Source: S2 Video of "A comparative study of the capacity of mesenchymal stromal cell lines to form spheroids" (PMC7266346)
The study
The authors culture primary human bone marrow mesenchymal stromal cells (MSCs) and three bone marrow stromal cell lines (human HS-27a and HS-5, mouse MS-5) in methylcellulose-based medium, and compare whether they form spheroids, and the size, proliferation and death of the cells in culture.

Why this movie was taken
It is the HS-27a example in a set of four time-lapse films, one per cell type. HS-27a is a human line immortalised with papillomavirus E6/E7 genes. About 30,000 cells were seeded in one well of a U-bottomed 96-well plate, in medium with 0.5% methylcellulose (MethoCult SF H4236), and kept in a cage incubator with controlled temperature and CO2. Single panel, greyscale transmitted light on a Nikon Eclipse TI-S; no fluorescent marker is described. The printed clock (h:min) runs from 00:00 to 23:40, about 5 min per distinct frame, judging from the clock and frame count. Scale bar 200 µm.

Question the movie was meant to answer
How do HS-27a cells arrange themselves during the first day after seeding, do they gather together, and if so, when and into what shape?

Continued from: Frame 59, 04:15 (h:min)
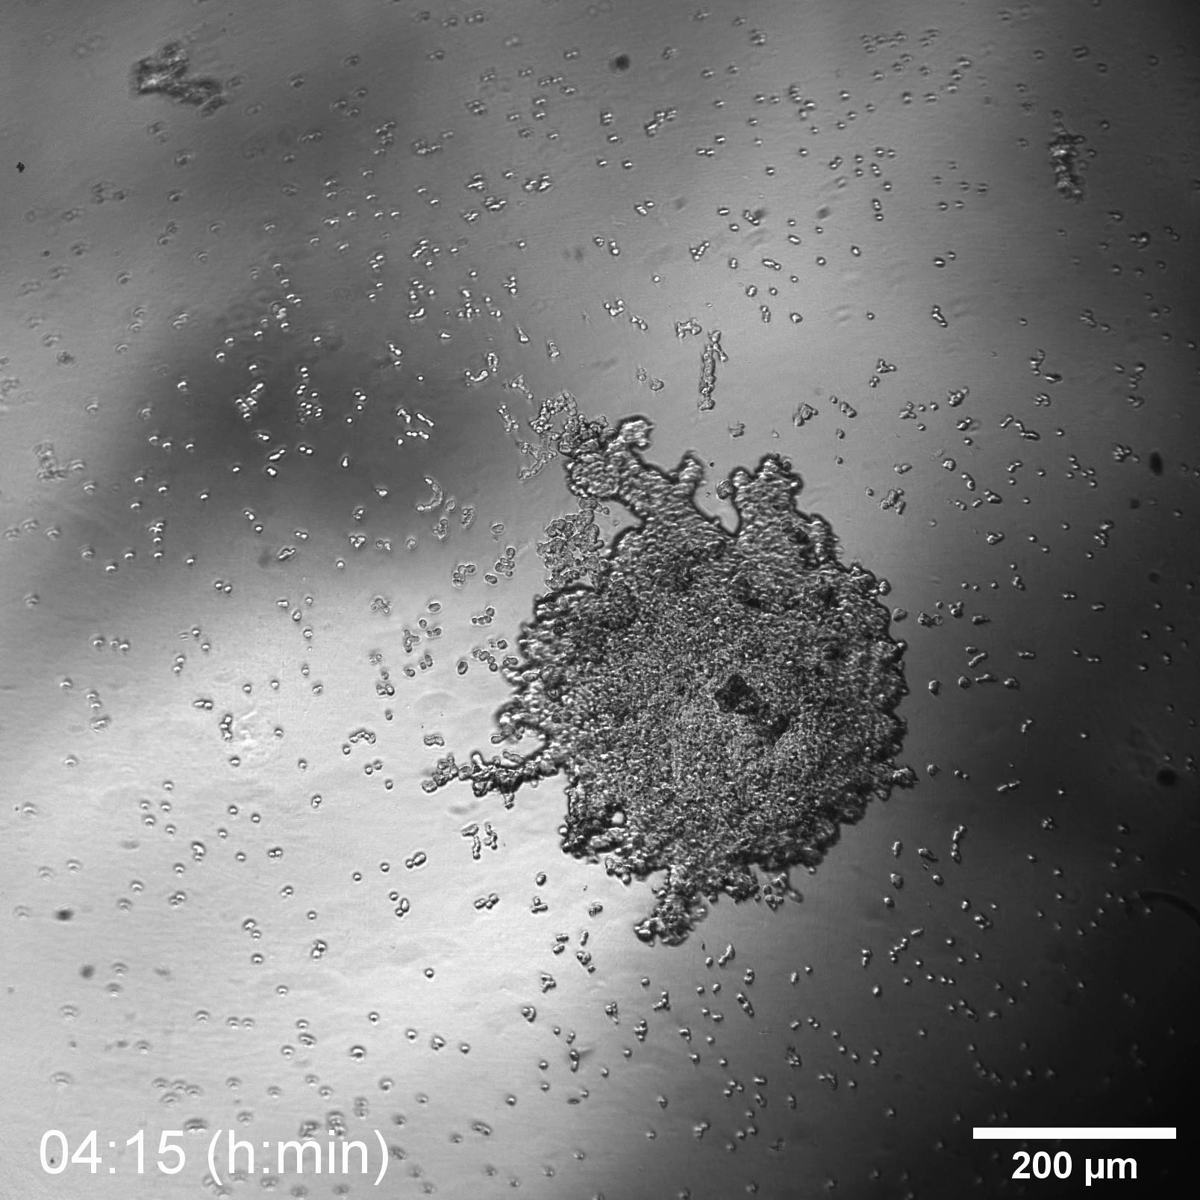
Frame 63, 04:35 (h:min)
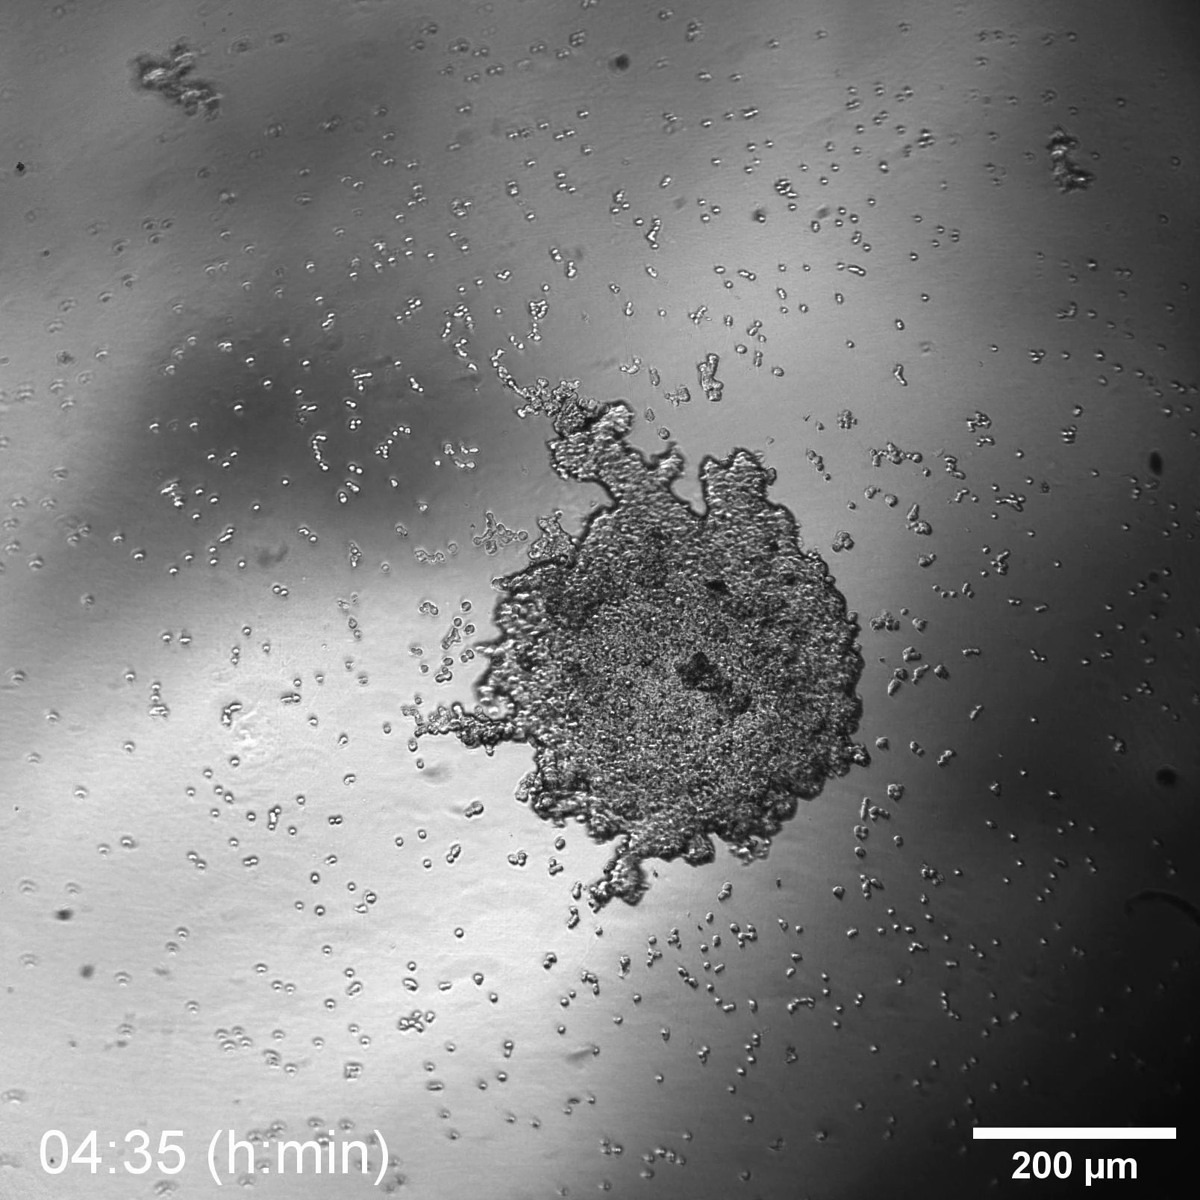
The HS-27a disc slides on a little farther, stops close to the place where loose cells converge, and draws in slightly. Its dark clump moves roughly 25 µm toward the upper-left side in the first 5 minutes, then only a few µm per minute or less. A body this small in thick medium has no momentum to coast on, so the decay means that the driving force itself fades, as on a slope flattening into a low point.

The trailing right margin advances about 45 µm and the leading left margin only about 20 µm, so the disc narrows from about 400 to 375 µm while keeping its arms and tail. The lower-left pinhole closes and the right rim becomes less jagged. Weight pressing onto the well bottom or cohesion with actomyosin tension could each produce this.

A detached chain above the disc offers a cleaner hint: without touching the disc, it shortens from about 75 to 45 µm, so cells rearrange within small clusters too, although upper cells could simply slide into lower ones. Small clusters still join, lengthening the tip of the upper arm. The cells remain granular, with no compact spheroid.

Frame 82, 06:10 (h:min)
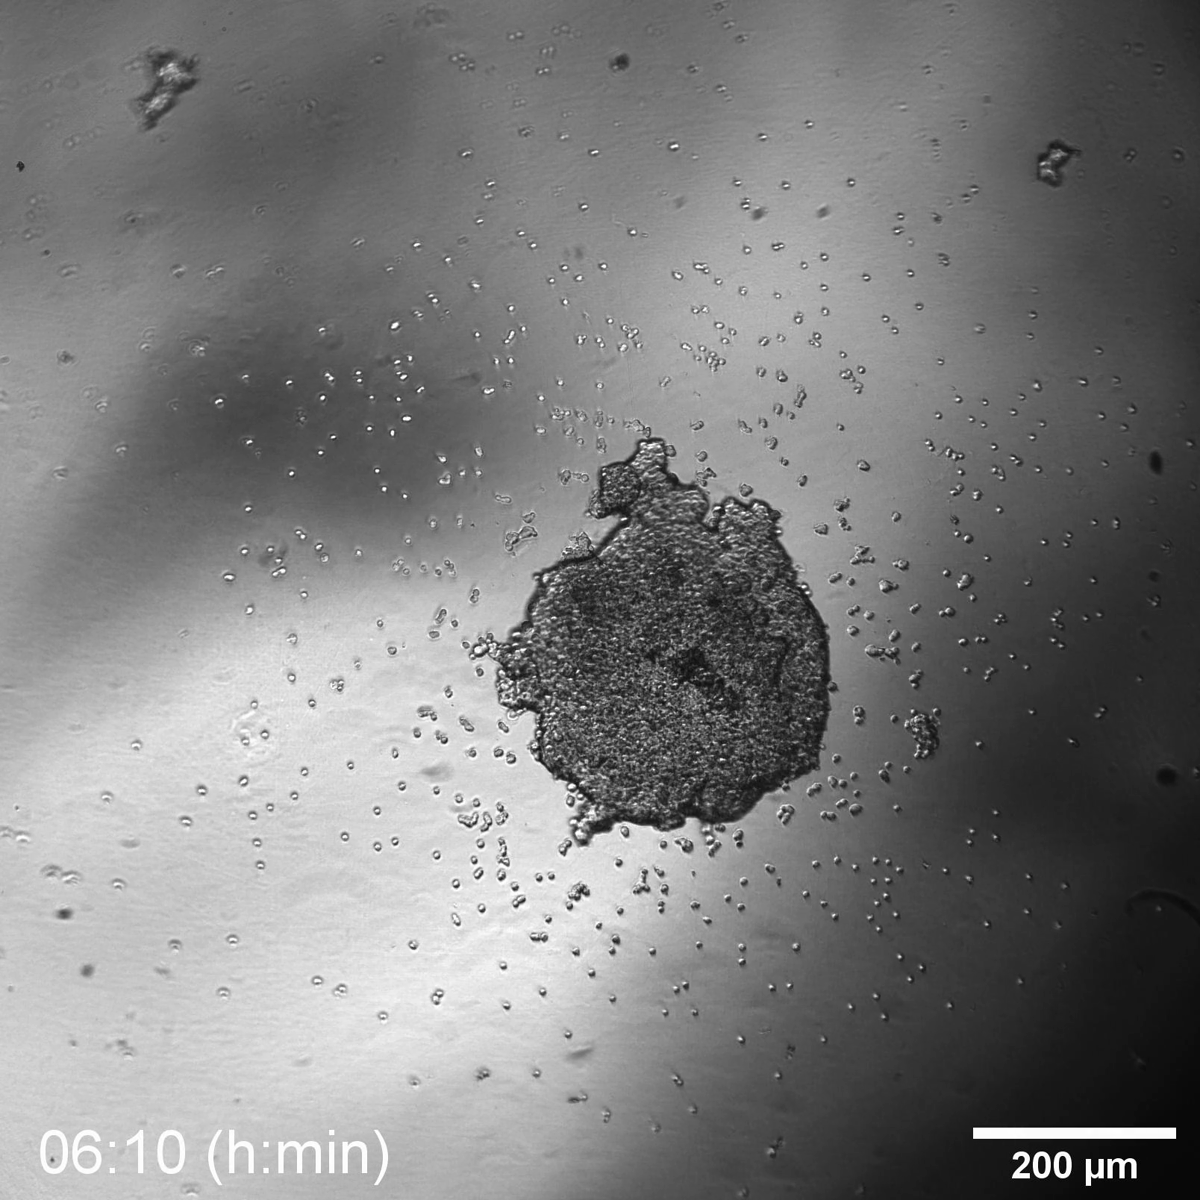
The HS-27a disc is now compacting as a cohesive tissue. Its width, including the left lobe, falls from about 375 to 325 µm, with the right and lower margins each drawing in roughly 30 µm around a nearly stationary dark clump. The disc now shrinks about its own middle, with few cells joining and no further bulk sliding. Adhesion plus actomyosin tension is therefore more likely than downhill flow, though settling under weight could still help.

The edge changes most. The left arm collapses into a blunt lobe by about 05:25, the upper arm's tip curls into a dense knob, the lower tail shortens, and the right rim smooths into a continuous dark border. Cells at a free edge probably gain contacts as this exposed surface shrinks. The darker interior suggests a thicker or denser mass.

Two detached clumps high on the wall also reshape while staying in place. One shortens from about 70 to 50 µm. In the larger, the free arm swings by some 60–70° between about 04:55 and 05:20, then begins to shorten and thicken, so even an isolated group bends around its own contacts. Compaction does not require the disc's weight. The right rim slows after about 05:40, and the remaining upper projections show that this is still not a spheroid.

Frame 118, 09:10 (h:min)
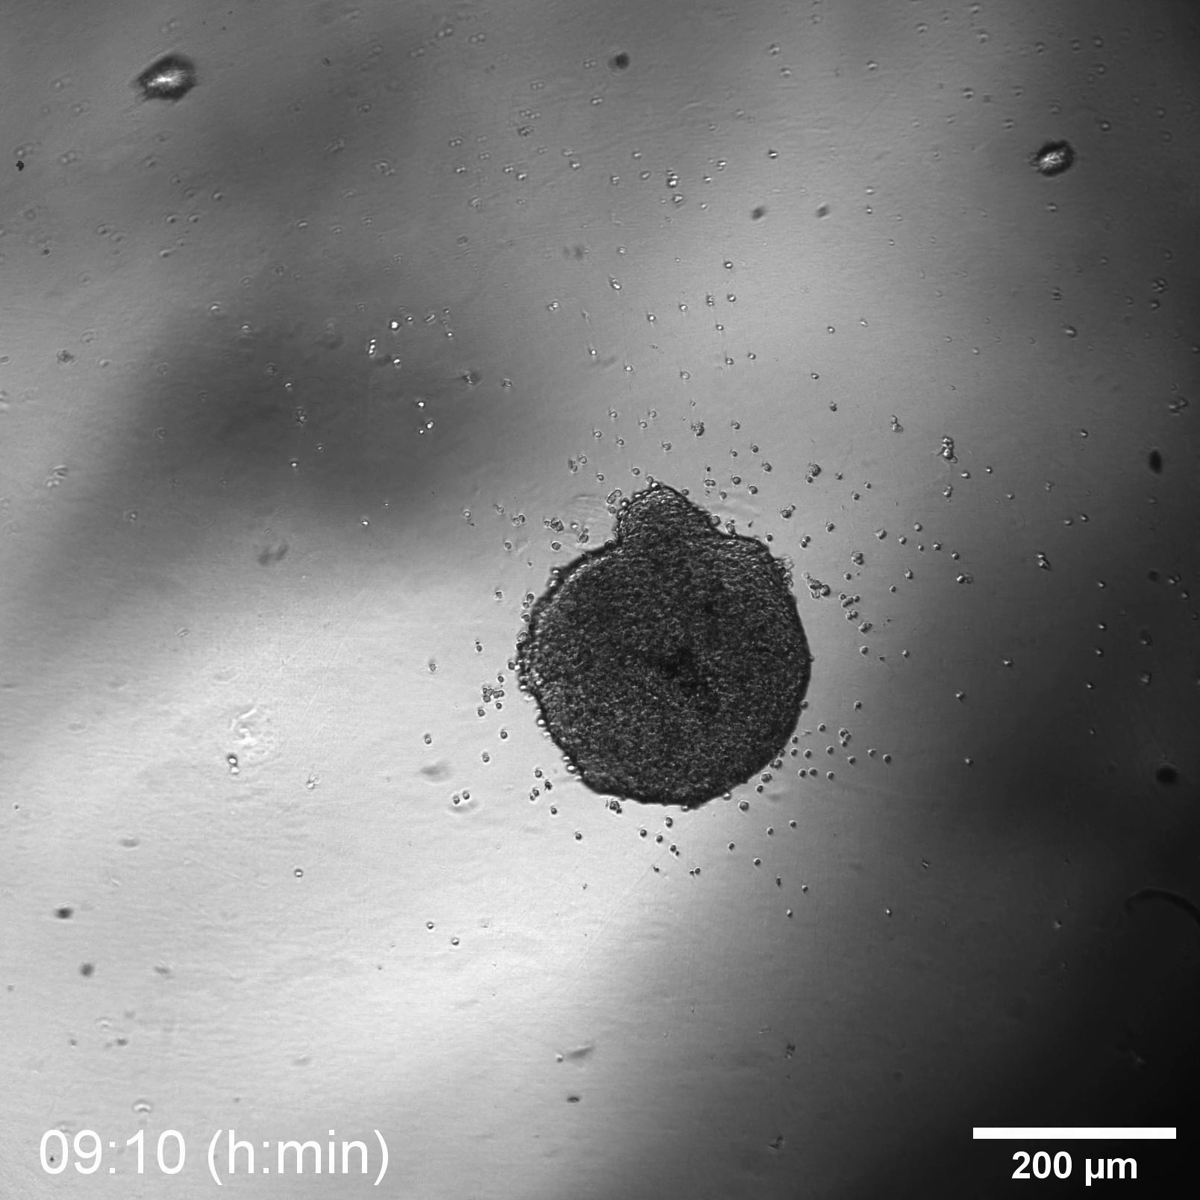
The HS-27a disc is rounding into an early spheroid, behaving like a viscous, cohesive tissue. Its width falls from about 325 to 290 µm and its length, including the upper projection, from about 385 to 320 µm, while cells keep joining. The body also darkens and its central clump becomes less distinct, so cells are probably stacking deeper, although a view from one side cannot measure height.

Projections are absorbed in turn: the upper right shoulder merges with the body by about 08:10, the lower tail is nearly gone by 08:40, and the forked upper arm fuses into one blunt lobe. Strengthening cadherin junctions and cortical actomyosin tension probably drive this reduction of exposed edge.

Both detached clumps high on the wall also become smooth, compact ovals almost in place, the best evidence yet for local cohesion over gravity. Single cells still drift inward, thinning out across the slope and collecting at the rim. The remaining upper lobe shows that rounding is incomplete.

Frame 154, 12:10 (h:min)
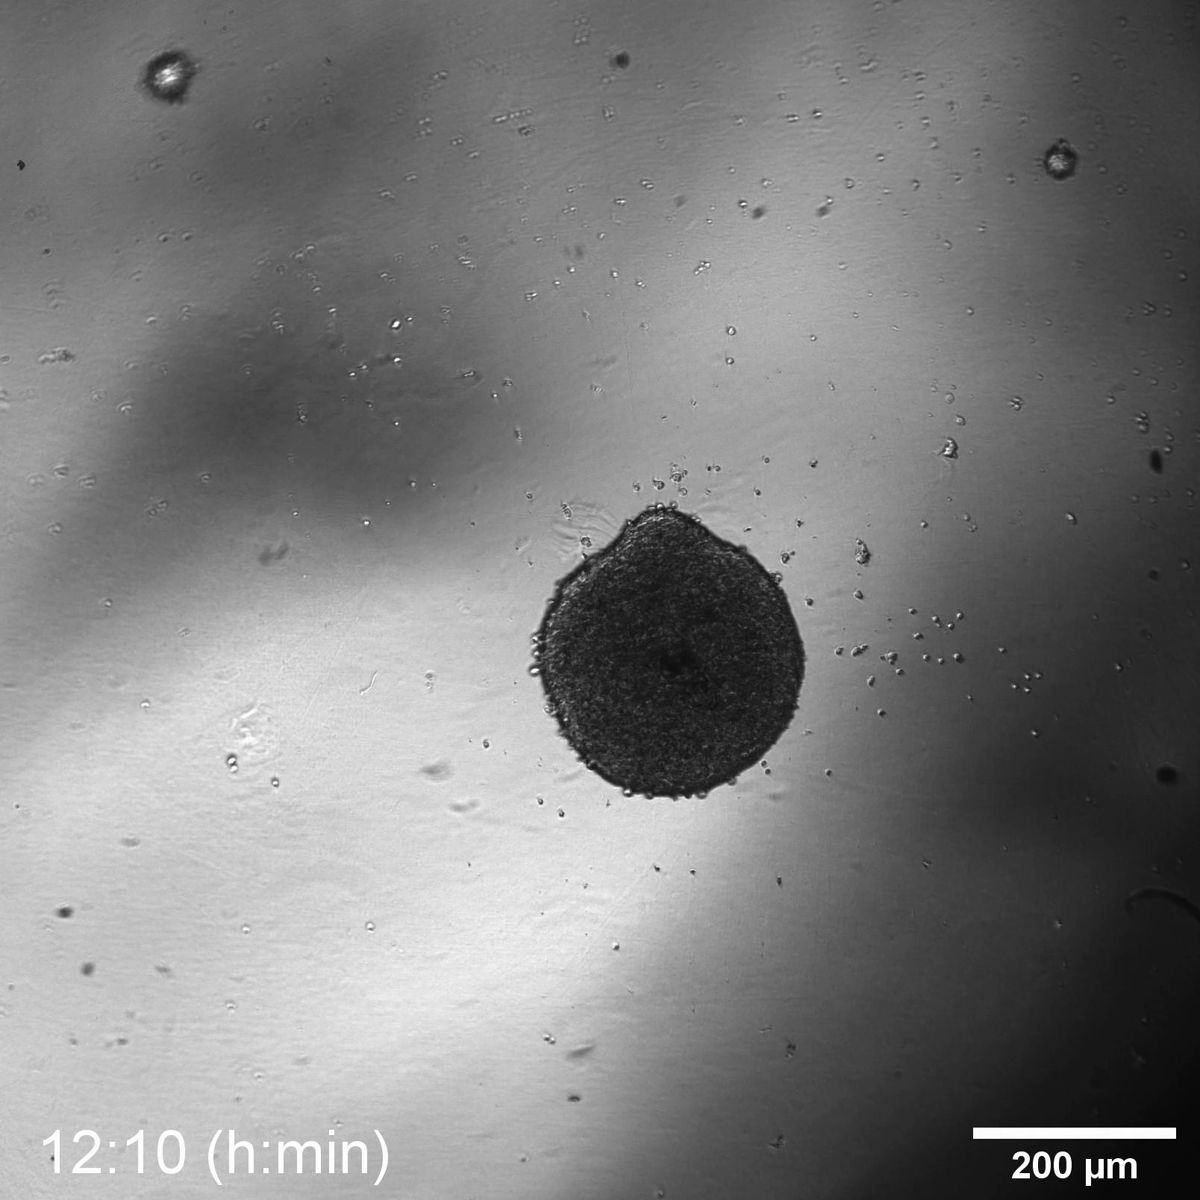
The HS-27a aggregate is maturing into a compact, pear-shaped early spheroid, with rounding now slower than before. Over three hours its width falls from about 285 to 265 µm and its length from about 315 to 285 µm. The upper lobe is absorbed as its neck widens and its side notches fill, leaving a blunt cone by 12:10. This gradual fusion fits adhesion and actomyosin tension working against the resistance of cells rearranging inside. The body darkens and its granular texture fades, consistent with tighter packing or greater depth.

The supply of loose cells is nearly spent. Most nearby singles reach the rim or collect into small clusters, especially on the right. Round cells still stud the smooth rim; they are probably late arrivals not yet integrated, though dying or dividing cells could look similar.

The clumps high on the wall also become rounder without moving much, so rounding remains local. The persistent cone means that a sphere has not yet formed.

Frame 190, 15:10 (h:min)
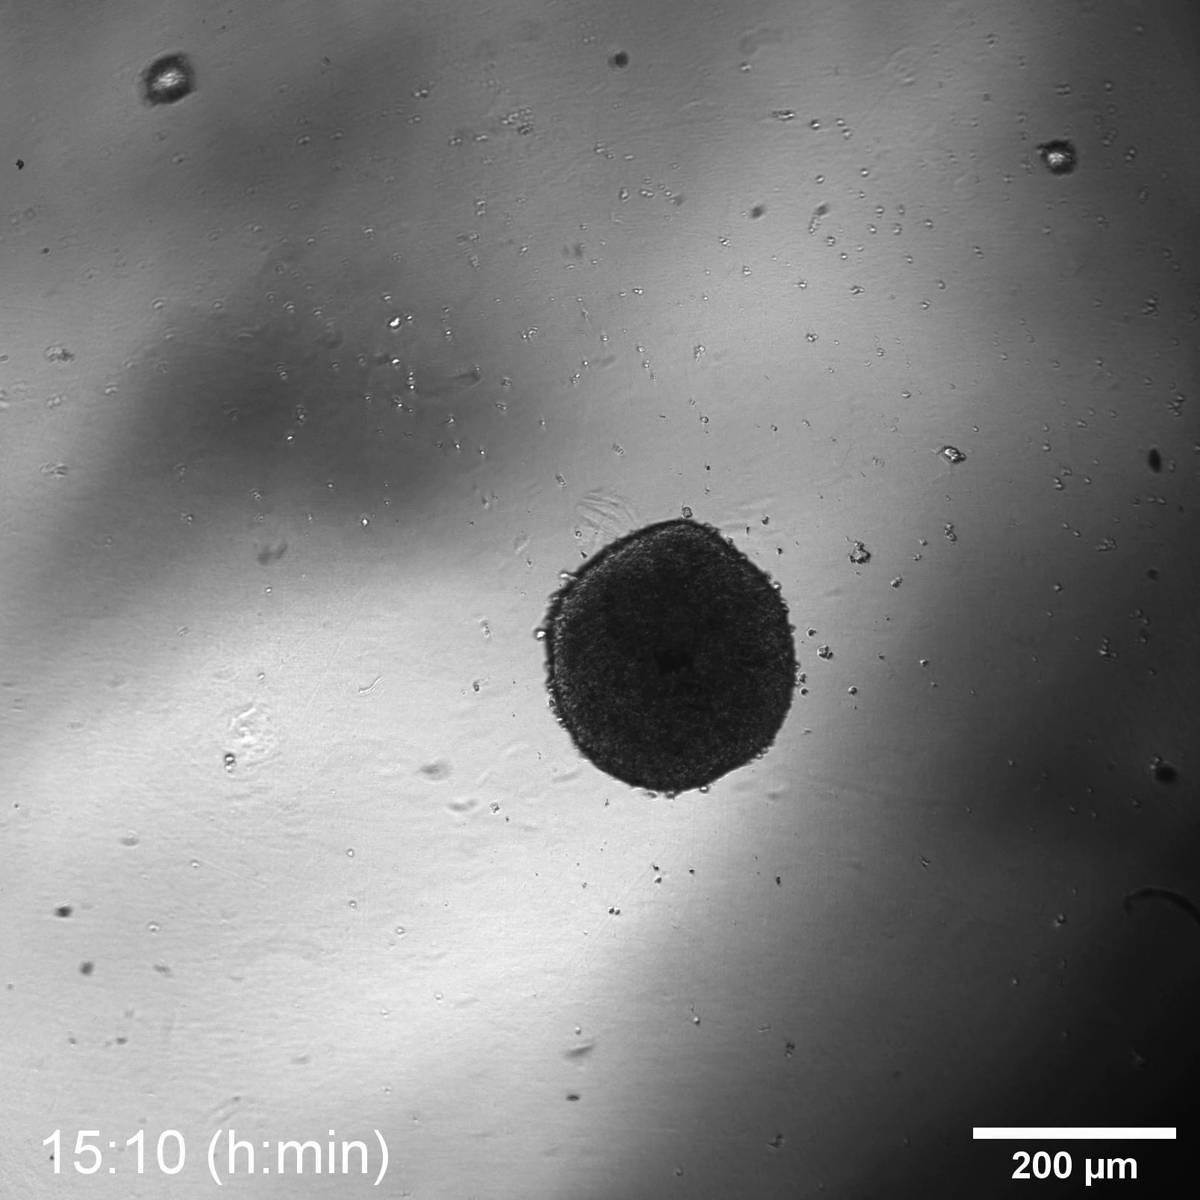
The HS-27a aggregate is now close to a rounded spheroid, and its last projection is almost absorbed. Width falls from about 265 to 245 µm and length from 285 to 270 µm, while the notches beside the cone fill until its flanks are nearly straight, leaving a blunt corner. Cells in the neck probably rearrange under surface tension from adhesion and cortical actomyosin, slowing as curvature, and so the driving force, declines. The interior darkens further, suggesting deeper or tighter packing. One layer of 7–8 µm cells on this footprint would hold only about 1,000, so if most of the 30,000 gathered, they must be many layers deep.

I called the loose supply nearly spent too early: a compact cluster descends the lower slope at about 6, then 3 µm/min, nears the rim by 14:10 and is gone by 14:40, probably incorporated or hidden beneath. Singles on the right also reach the rim or cluster, while some round surface cells remain.

